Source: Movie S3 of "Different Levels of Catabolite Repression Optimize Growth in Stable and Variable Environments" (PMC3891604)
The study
The authors move Saccharomyces cerevisiae between sugars, measure growth of populations and single cells, and experimentally evolve strains by cycling them between glucose and maltose. After a sudden transfer, they score for each cell when a first new bud appears or an existing bud resumes growth.

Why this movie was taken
It records the unevolved starting strain, AN296 (S288c-derived, constitutively expressing YeCitrine), for comparison with evolved isolates filmed under the same treatment. Cells were grown for 22 h in glucose medium, then transferred to maltose medium and trapped between a coverslip and an agar pad. Single panel, greyscale transmitted light (caption: DIC; methods: brightfield); no fluorescence is shown. Scale bar 10 µm. A clock in hours is printed on labelled frames; the first frame has none and the last reads 0.307 hours, so the clock may restart and the full time span is unsure. Methods give one image every 15 min for lag measurements, not confirmed for this file.

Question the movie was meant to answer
What do individual cells of the starting strain do after the transfer to maltose, when, and how much do they differ from one another?

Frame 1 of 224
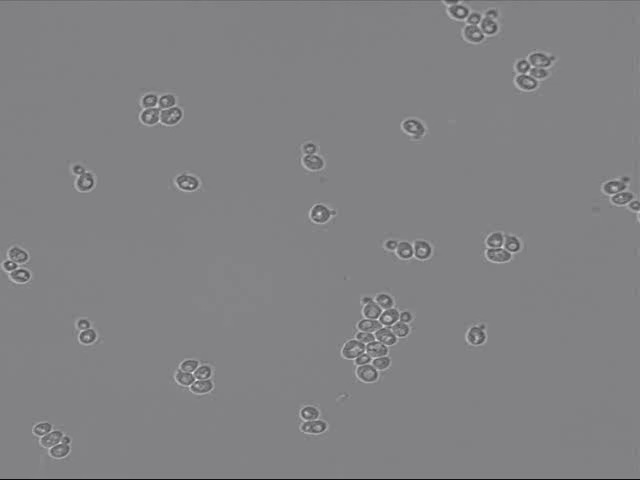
These budding yeast cells have just been moved from glucose to maltose, and each must refit its metabolism before it can grow again. In other work, glucose represses the MAL genes through Mig1 and also represses respiration genes. Maltose enters through a proton-coupled permease and is split by maltase into two glucoses, while a MAL activator turns both genes on. A cell grown for 22 h in glucose should therefore carry little of either protein, and it needs energy to make the first copies, probably from residual maltose uptake, reserves or respiration. The movie asks which cells manage this, and how soon.

The cells still carry the imprint of growth on glucose: they were caught at many cell-cycle stages. Several mothers bear tiny buds, others have buds about half their size, and a few single cells show no clear bud. Groups of three or four, and one of over a dozen, are probably recent relatives that have stayed together, though settling could also cluster them. Cell outlines are smooth and the interiors hold rounded structures, likely vacuoles, with no obvious lysis. One still image cannot show whether any bud is growing or has stalled, so these bud sizes are the baseline for judging resumption.

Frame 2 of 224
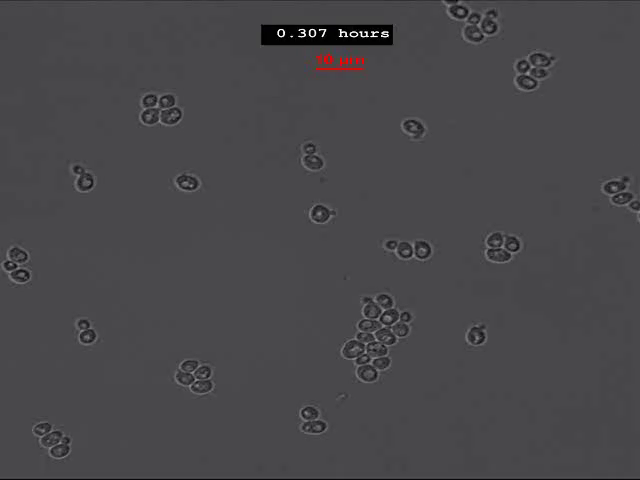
The cells cannot yet be judged as growing or stalled, because this frame is probably the same moment as the baseline shown with different brightness. Every cell sits in exactly the same place, with the same bud and the same vacuole-like structures, whereas the field drifts slightly between later time points. Unchanged nubs and half-size buds therefore say nothing about the speed of the response, and the darker interiors reflect the display, not the cytoplasm.

What the frame adds is a clock, 0.307 hours. If it counts from the transfer, the cells have already spent about 18 minutes in maltose, long enough in other work for yeast deprived of glucose to cut translation and lose polarised actin. Any such response would have begun before the first picture. Whether these cells have started inducing MAL genes cannot be seen without a reporter.

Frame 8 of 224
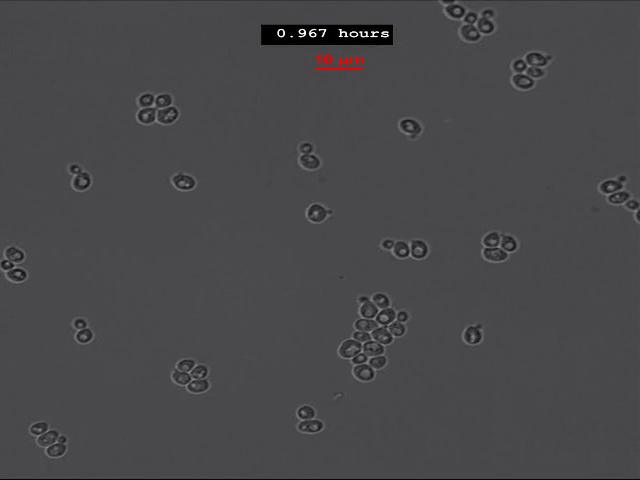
The cells have stopped growing across the whole population. Over 40 clocked minutes (0.307 to 0.967 hours) the single mothers with tiny buds still carry only a nub, medium buds keep their size relative to their mothers, and no unbudded cell has clearly started a bud. In rich glucose, many tiny buds would be obviously larger by now, so this is the first real evidence for a pause.

Because cells stall at every bud size, the block is probably not a G1 checkpoint alone but a shortage of energy and biosynthesis for bud growth itself. In other work, sudden glucose loss rapidly cuts translation and depolarises actin, which would stop delivery of membrane and wall material to the bud. Outlines stay intact, without visible lysis, so the arrest looks tolerated so far. No cell is yet visibly ahead of the others; differences in MAL induction or respiration could already exist unseen.

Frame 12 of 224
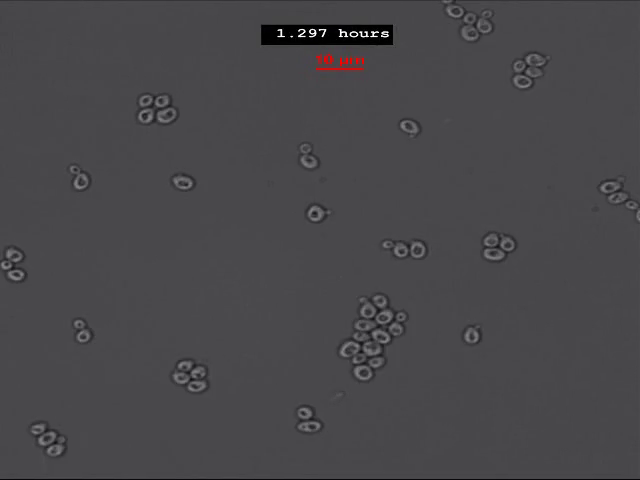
The population stays arrested. After another 20 clocked minutes, now about an hour after the first clock reading, tiny buds are still nubs, medium buds keep their size relative to their mothers, and cell numbers in each group are unchanged. A small nub is visible in the notch of one three-cell group, but a shift in focus could have exposed it, so I would not score it as a new bud. The same shift inverts cell contrast and makes outlines look tighter, so it is not evidence of shrinkage or vacuole remodelling.

In rich glucose, an hour would carry many small buds most of the way to division, so a slight slowing cannot explain this. The cells probably still lack enough maltose uptake and cleavage, or enough respiration, to fuel bud growth. MAL induction may have begun in some of them, but no cell has clearly resumed, so differences in lag are not yet visible. Outlines remain intact, although that cannot establish viability.

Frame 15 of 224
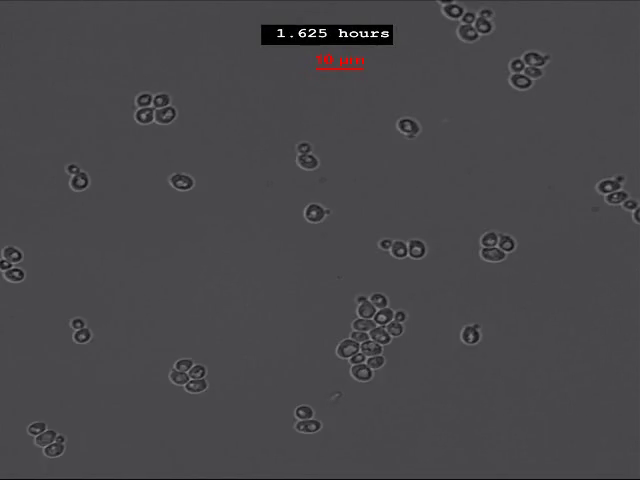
No cell has escaped the arrest in these 20 minutes. Mothers with nubs still carry nubs, half-size buds have not gained on their mothers, and no unbudded cell has clearly started a bud. The nub in the notch of the three-cell group is no more prominent as focus shifts back, which supports leaving it unscored; the fuller-looking cells reflect that same shift, not growth.

A silence of 1.3 clocked hours is still short for this switch. In other work the quickest yeast cells need around five hours to resume growth after moving from glucose to maltose (PMC7259953), so the absence of an early starter here is expected and says little about how many cells will adapt. Nor would it follow that leftover MAL proteins set the delay. In that system the permease is too scarce to matter after only two hours in glucose, and lag tracks respiratory capacity better than inherited MAL protein (PMC6211830). Restarting here therefore probably depends on new synthesis, most easily powered by cells able to respire.

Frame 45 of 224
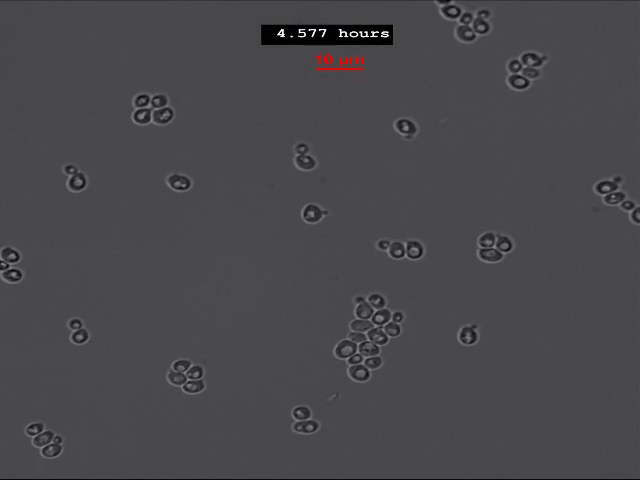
Bud growth stays arrested for nearly three more hours, but the cells are no longer alike inside. Most darken and show a sharper vacuole-like body, whereas two neighbours in the large cluster and one cell in a group of four fade to a flat, faintly grainy interior at the same focus, without enlarging. In other work, acute glucose starvation shrinks yeast and swells the vacuole, crowding the cytoplasm (PMC4811765), so the sharp cells probably show the ordinary starved state. The faded three could be in a different metabolic state or failing; nothing here separates these.

Mothers with nubs still carry nubs, half-size buds have not enlarged, no unbudded cell has clearly started a bud, and no group has gained a cell.

A pause now over 4 clocked hours does not by itself show failure, because comparable cells have taken from five to more than 20 hours in other work (PMC7259953). Little maltose entry and repressed respiration probably leave most cells short of energy; incomplete relief of repression or a weak MAL activator could also contribute.

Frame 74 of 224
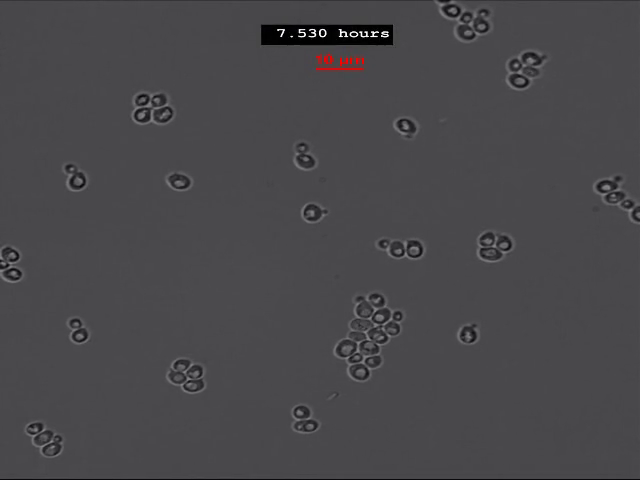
Budding remains arrested for another three clocked hours, so the lag now exceeds 7 hours with no visible early starter. Mothers with nubs still carry nubs, half-size buds have not gained on their mothers, no unbudded cell has clearly started a bud, and the groups keep their cell numbers.

The two flat, grainy cells in the large cluster and the one in the group of four remain so beside sharp neighbours at the same focus, so they are in a lasting internal state. They have not clearly enlarged, which leaves both early adaptation and slow decline open.

With roughly 40 scorable cells and no restart, a constant chance of escape would probably be no more than about 1% per hour. The chance may instead rise later, if cells must first derepress respiration and then build permease and maltase. In other work respiratory proteins rise about four hours before a cell escapes, and MAL proteins only around the escape itself (PMC6211830). Once some maltose enters, its glucose could fund more uptake, making restart abrupt. Intact outlines do not prove that all cells can still reach that point.

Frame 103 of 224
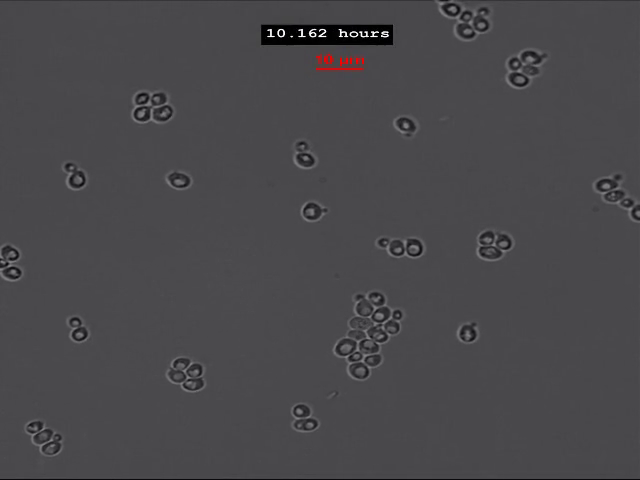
One of the pale cells may have begun to stir, although no cell has budded after nearly 10 hours. The larger flat cell in the big cluster is about 5% larger in outline than at the start of this interval, while its sharp neighbours hold their size. The change is small, so it could be early growth or water entering a failing cell.

Elsewhere the arrest is complete. Mothers with nubs still carry nubs, half-size buds have not gained on their mothers, no unbudded cell has clearly budded, and no group has gained a cell.

The chance of escape has therefore not risen enough to give a bud. Most cells probably remain in a loop of little maltose entry, little ATP and so little MAL protein. In other work, cells that never resumed growth showed no sign of making new protein (PMC6211830), which fits such a trap, but without a reporter or viability marker the movie cannot show it.

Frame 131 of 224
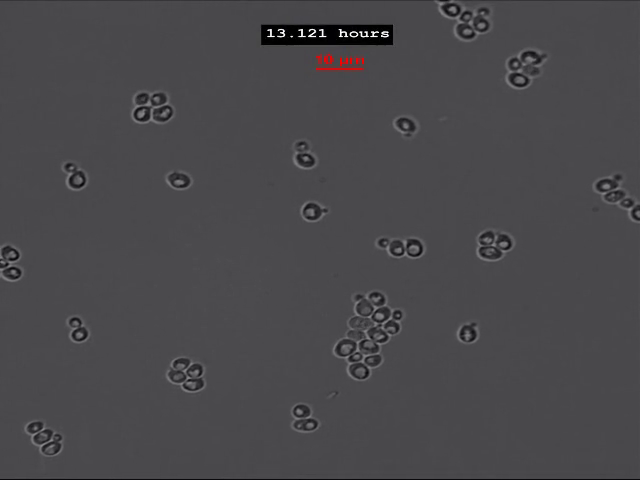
The two pale cells of the large cluster are now enlarging, well before any bud appears. The larger has gained about 6% in outline over these three hours and roughly 15% since 4.6 hours; its pale neighbour has gained about 10%. Sharp cells around them stay within a few percent of their starting size. Steady enlargement with an intact outline favours slow recovery of biosynthesis, though swelling from failing water balance would look similar. The pale cell in the group of four has barely changed.

No cell has budded after 13 hours. Mothers with nubs still carry nubs, half-size buds have not gained on their mothers, and no group has gained a cell. With about 40 cells and no new bud, a constant chance of escape would be below roughly 0.6% per hour.

The remaining cells keep distinct vacuole-like structures and are probably surviving on reserves and autophagy, as starved yeast can in other work, but that is maintenance and not evidence of MAL induction.

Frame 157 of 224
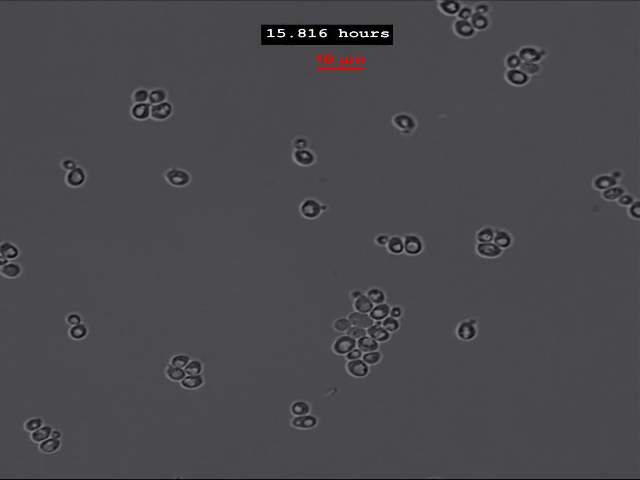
One cell has finally broken the arrest. The larger pale cell in the big cluster keeps filling out and loses its grain, and a bud joins it: absent at 14.8 hours, a blurred hint at 15.2, clear by 15.5, and more than half its mother's diameter by 15.8. The second pale cell also touches the bud, so parentage is probable rather than certain. Hours of gradual enlargement preceded budding, so metabolism probably recovered in this cell long before its cycle resumed.

Slow preparation and then fast bud growth fits a threshold: restored respiration could fund the first permease and maltase, after which maltose pays for more. Nutrients leaking from neighbours are an alternative.

A cell in a distant group behaves quite differently. Between 13.1 and 13.5 hours it abruptly loses its vacuole contrast, without enlarging, and stays blank. Such a sudden change probably marks failing membranes, though only a viability dye could confirm death.

Other cells stay stalled, nubs and half-size buds included, so differences in lag between cells are now visible.

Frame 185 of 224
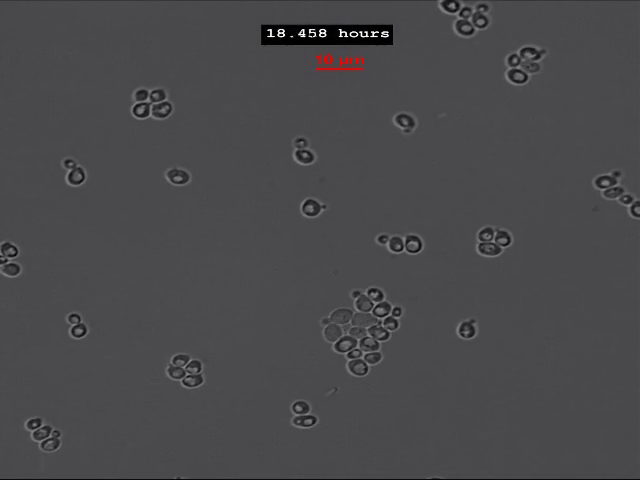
The restarted cell has become a growing lineage. Its first bud enlarges to nearly its mother's size by about 17.1 hours, when a second bud has appeared beside it. That bud is large by 18.5 hours, when two more have appeared: a nub on the outer side of the first two new cells, and a small bud in the gap between them and the two original pale cells. The outer nub lies away from the original cells, so a daughter is probably budding already. Successive buds less than two hours apart suggest steady cycling, so the delay lay mostly in getting started. Daughters probably inherit active metabolism, permease and maltase and so skip the lag.

The second bud also touches the other original pale cell, so that cell could be a parent, but its own outline does not enlarge here.

Sharp, arrested cells touching the lineage still show no growth, which weakens the nutrient-leak alternative and favours a change inside the restarted cell; heritable mutation cannot be excluded. Elsewhere, nubs and half-size buds stay stalled: one lineage dividing, the rest waiting or unable to restart.

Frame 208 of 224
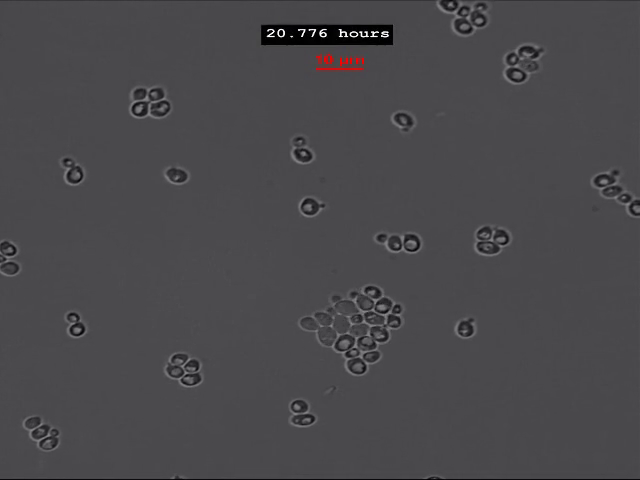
The restarted lineage expands through its daughters, but its founder abruptly changes. The outer nub becomes a near full-size cell by about 19.5 hours, when another nub has appeared beyond it; that one is large by 20.8 hours, the bud between the first daughters and the original cells has filled out, and two more nubs sit along the edge. Roughly three full-size cells have become about six in 2.3 hours, so daughters probably inherited the means to grow without a lag of their own.

Between 20.4 and 20.8 hours the original mother shrinks by about a quarter and turns sharp and dark, and the young pale cell touching it condenses too. They may be mother and bud sharing one fate: loss of water, return to a starved-like state, or death. The other original pale cell instead enlarges by about a quarter and turns smooth, so it is probably adapting, though no bud can be assigned to it.

In a small distant group, one end cell loses its contrast between 19.8 and 20.1 hours without outgrowing its starting size. Such a sudden change looks more like failing membranes than escape. Other nubs and half-size buds remain stalled.

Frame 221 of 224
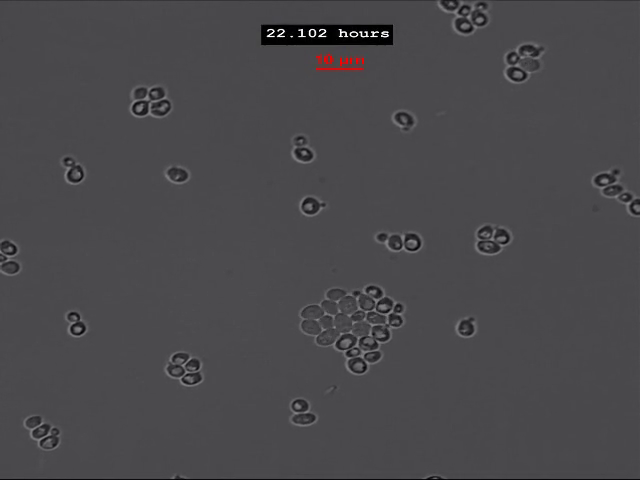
The restarted lineage keeps dividing, while no second lineage has clearly begun. The two nubs on its edge grow into near full-size cells in 1.3 hours, and a smaller cell, probably another bud, appears between cells that have pushed outward. Going from about six to nine full or nearly full-size cells, after three to six in the previous 2.3 hours, suggests a doubling time of roughly two hours. The founder stays shrunken and dark, but the small cell beside it looks fuller and paler again, so its collapse may be partly reversible.

Sharp neighbours in the same cluster stay arrested, including one with a stalled nub. Shared surroundings thus do not suffice; the difference probably lies in metabolic state, including respiration, permease and maltase.

The long-pale cell in the group of four loses its grain and enlarges, as the first restarter did, so it is the best candidate for a late escape. An oval cell in the pair near the colony instead abruptly loses its bright vacuole-like spot by 21.1 hours, without enlarging, and is more likely failing. Neither has budded. After 22 clocked hours, about one of 40 scorable cells has clearly restarted; the rest may be waiting, dying or unable to recover.

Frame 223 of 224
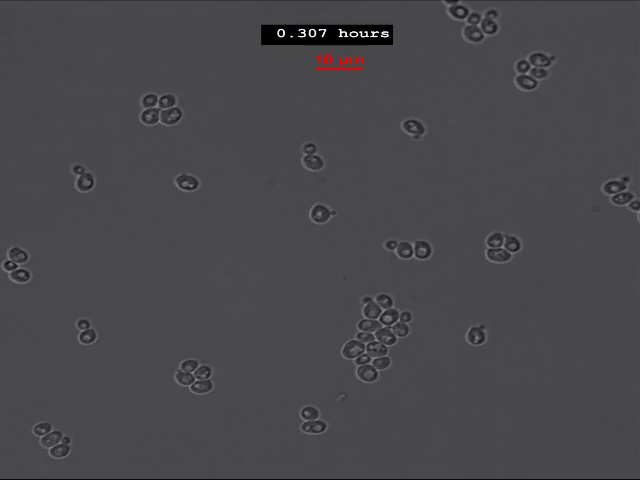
The population has not reverted: the clock returns to 0.307 hours and the restarted lineage is gone, so this is the starting state shown again after the 22-hour record. That allows a direct before-and-after comparison. The large cluster began with about 14 cells and buds and ended with about 23. If all the new cells came from the first restarter, one cell became about ten in the seven hours after 15.2 hours, roughly a two-hour doubling; if its pale neighbour contributed, growth was slower. Either way, a long delay in starting was followed by sustained growth.

Elsewhere, the same nubs and half-size buds appear at both ends of the record, with no gain, which confirms the prolonged arrest. The three long-pale cells all began with visible internal structure, so they faded after transfer. One became the restarter, another enlarged beside it, and the one in the group of four ended about a quarter larger without budding, probably adapting late, though failing water balance remains possible. Without a MAL or viability reporter, the movie cannot tell whether the others could still recover.

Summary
Growth on maltose requires yeast to import the sugar through a permease and split it with maltase. In other work, glucose represses both genes and also respiration, so glucose-grown cells probably lack the tools to use maltose and the energy to make them. Here, AN296 cells stopped at every bud stage by the first clocked readings (0.3–1.3 hours), and nearly all stayed stopped for 22 hours. Most became dark with sharp vacuoles, but three faded by about 4.6 hours. Two of these, neighbours in the large cluster, enlarged from roughly 7.5–12 hours. The larger gained nearly 20% and probably made the first bud, seen at 15.2–15.5 hours. Its descendants kept budding, doubling roughly every two hours, and the cluster grew from about 14 to 23 cells and buds. Near 20.8 hours the founder and a young neighbour abruptly shrank and darkened while other descendants grew. Three cells elsewhere suddenly lost contrast without enlarging and were probably failing. Slow preparation, then sustained growth, fits a threshold with positive feedback, but no reporter shows MAL proteins or respiration. The last frames replay the start.

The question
About one of 40 scorable cells clearly restarted, near 15 hours, and its lineage then divided steadily. Two others enlarged without a bud that can be assigned to them, at least three may have died, and the rest neither budded nor enlarged a bud over about 22 clocked hours. The cells therefore differ sharply in outcome. The movie answers the question partly. Frames 2–131 show the shared budding arrest and the early divergence, frame 157 the restart, frames 185–221 the expansion, and frame 223 the starting state. One restart cannot define a lag distribution, the exact transfer time is unsure, and death is inferred. In the companion film of evolved Isolate 1 under the same treatment, new buds appear from about 2.6 hours and most groups are growing by 7–8 hours, so AN296 is much slower and far fewer of its cells recover.

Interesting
1. The probable restarter faded by about 4.6 hours and enlarged for some seven hours before budding. In the film of evolved Isolate 3, several cells also fade and swell before budding. In other work respiratory proteins rise about four hours before escape and MAL proteins only around it (PMC6211830), so the fading could mark early recovery. Confidence is moderate. Film respiratory and MAL reporters with vacuole and viability dyes.

2. Cells stalled with buds of every size, so energy or biosynthesis probably limits bud growth itself, beyond any G1 block. I am confident of the stall, moderately of the cause. Measure ATP, actin polarity and cell-cycle markers after transfer, and test whether returning glucose restarts the existing buds.

3. Descendants budded promptly while sharp neighbours touching them stayed arrested, yet the founder later shrank by about a quarter. Inherited metabolic capacity could explain the first, as could a mutation; the shrinkage could be death or a return to starvation. I am confident of the contrast, moderately of inheritance. Recover the lineage, regrow it in glucose for many generations, then retest its lag and sequence it. A viability dye would settle the founder's fate.

